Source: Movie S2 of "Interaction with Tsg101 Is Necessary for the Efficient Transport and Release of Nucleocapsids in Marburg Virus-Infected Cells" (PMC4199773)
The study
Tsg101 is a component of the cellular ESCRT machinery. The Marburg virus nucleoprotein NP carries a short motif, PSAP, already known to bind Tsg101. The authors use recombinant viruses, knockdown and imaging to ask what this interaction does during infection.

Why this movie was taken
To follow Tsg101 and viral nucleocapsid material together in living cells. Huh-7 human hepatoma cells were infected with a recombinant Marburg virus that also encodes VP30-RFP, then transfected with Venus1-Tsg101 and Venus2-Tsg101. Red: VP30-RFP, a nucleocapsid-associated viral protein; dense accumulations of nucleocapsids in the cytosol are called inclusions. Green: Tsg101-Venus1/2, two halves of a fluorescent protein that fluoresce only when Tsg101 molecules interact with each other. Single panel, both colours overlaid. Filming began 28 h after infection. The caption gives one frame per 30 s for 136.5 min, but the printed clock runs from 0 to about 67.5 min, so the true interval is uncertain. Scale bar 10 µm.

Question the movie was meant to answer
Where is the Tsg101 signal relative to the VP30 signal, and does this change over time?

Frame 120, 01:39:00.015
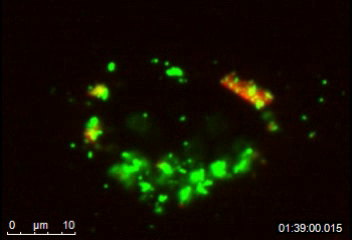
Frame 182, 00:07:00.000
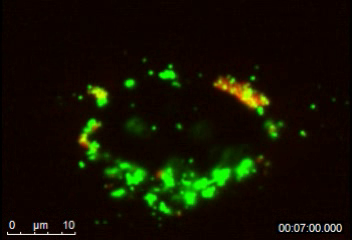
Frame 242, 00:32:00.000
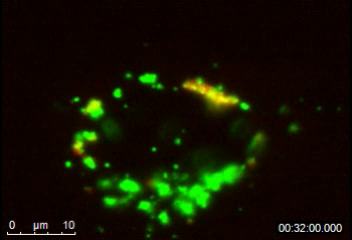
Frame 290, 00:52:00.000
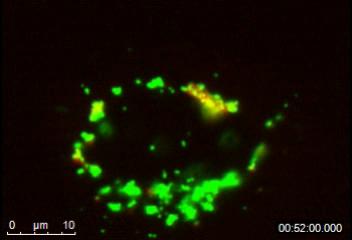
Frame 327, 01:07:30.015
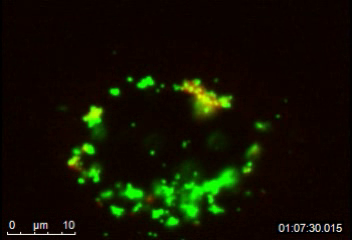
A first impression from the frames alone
Dim round bodies and the large inclusion shift together past nearly stationary Tsg101 puncta. Seen: during the second clock the faint discs in the dark central area shift together by roughly 5-7 µm toward the small inclusions. The large inclusion shifts about 5 µm the same way. The two bright puncta over the same area hardly move, and the small inclusions and much of the perinuclear band move much less. Inference: if the discs are intranuclear bodies such as nucleoli, the nucleus is translating or rotating and the large inclusion moves with it, while the two puncta lie in cytoplasm above or below. This would explain the large inclusion's relocation without invoking viral transport. It also makes the large inclusion's shared motion with nearby Tsg101 weak evidence of binding.

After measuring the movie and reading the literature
Viral inclusion drifts with dim bodies over nucleus
In one Marburg-infected cell, three faint round bodies and the largest viral inclusion drift the same way across a nearly stationary nuclear shadow; a slowly rolling nucleus would explain this, but sliding of material over a still nucleus fits the tracks at least as well.

The first reader noticed dim round bodies in the dark centre of one infected cell drifting together with the largest viral inclusion, past two bright Tsg101 dots. No nuclear marker or z-stack exists, so what the discs are and whether the nucleus turns cannot be tested directly.

The differential motion itself is real, in one cell. Three of three discs and the large inclusion go left; the middle disc moves 6.6 µm and the inclusion 5.3 µm, while two of two puncta and two of two small inclusions move about 1 µm or less in x. Duplicated frames, the join between recordings and the instrumental focus wobble cannot produce it.

The description needs correcting. The discs do not shift equally. The left one is lost at the left edge, and the right one becomes trackable only on entering from the right edge around frame 228. The spacing of left and middle discs shrinks. Diffuse VP30-RFP leaves a nucleus-sized shadow that drifts only 1.9 µm at nearly constant width. So, if the shadow is the nucleus, it has not travelled far, and simple translation fits worst.

Rolling of the nucleus would produce exit at one limb, entry at the other, and foreshortening, and could explain the blurred lobe that the inclusion extends over the shadow. An early fit favoured roll strongly over translation. A fairer test with non-overlapping windows and realistic radii weakened this: letting each body slide at its own speed ratio fits better than a rigid roll, both for four bodies (BIC 48 versus 65-69) and for the discs alone. The right disc also does not co-vary with the inclusion (r=-0.2, n=4), and the roll angle is poorly determined. I put rolling at about 45% and sliding of perinuclear material at about 38%. Independent transport of the inclusion is less likely, because its velocity follows the middle disc (r=0.72, n=8). The cause of the motion is untested; the fast phase starts just after filming restarted at a shorter interval.

Shared motion of the inclusion with nearby Tsg101 is indeed weak evidence of binding. Yet the paper's accumulation claim stands apart: mean green signal on the inclusion rises from 51 to 122 before the fast shift and to about 155 afterwards.

The paper does not discuss the motion; Fig. S2A prints it unmarked. The nearest paper opened says inclusions usually move randomly over short periods. Nuclear rotation is known biology, from memory. What remains is one unreplicated, plausible case.

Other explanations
1. Perinuclear cytoplasm (cortex, ER, large vesicles) sliding over or under a still nucleus, carrying discs and inclusion: about 38%. For: better fit with per-body speeds; discs are green and sometimes ring-like, D1 brightens near frame 182. Against: two puncta over the same area do not join in; exit and entry at the limbs are not specifically expected.
2. Translation of the nucleus as main cause: about 5%. For: the shadow drifts 1.9 µm left. Against: that is about a third of D2's travel, and common translation fits worst.
3. In-plane rotation: about 3%. Against: 4 of 4 bodies at left, centre, right and top right go left. P2's 14.6 px rightward motion relative to the shadow is the only opposite motion.
4. Independent transport of the inclusion: about 7%. For: D3 does not co-vary with it and the inclusion slows more than D2 after frame 250. Against: shared direction, onset and slow-down with D2.
5. Drift, focus or splice artefact for the differential motion: about 2%. Against: objects in the same frames diverge.
The fast phase starts within about 5 min of the restart at a shorter interval; this coincidence (possible light or handling effect) is unexplained.

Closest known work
Nearest opened besides the source: PMC12607913 (passages). Same: live imaging of filovirus inclusions. It says inclusion bodies typically show random, non-directional movement over short periods. Different: here 1 inclusion makes a directional 4-5 µm move with 3 dim bodies over about an hour.
PMC4199773 (opened): same movie; Tsg101 accumulation only.
PMC2850381 (listing only): BICD2-dynein positions nucleus and centrosomes; no inclusions or rolling.
Nuclear rotation in cultured cells is established knowledge recalled from memory; searches did not return those papers, so no such paper was opened. None was found on perinuclear aggregates turning with the nucleus.
Left as new: one unreplicated case of an inclusion moving together with bodies over the nucleus.

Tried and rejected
First D2 tracker locked onto a punctum; replaced by a punctum-masked disc filter. Sharpness versus focus phase could not order objects in depth (1-2 frame differences). Rigid roll first looked decisive against translation, but that test used overlapping windows and unlimited radii; redone with a sliding rival, it no longer favours roll. One crashed fit was redone. Splice artefact rejected. Other movies not usable.

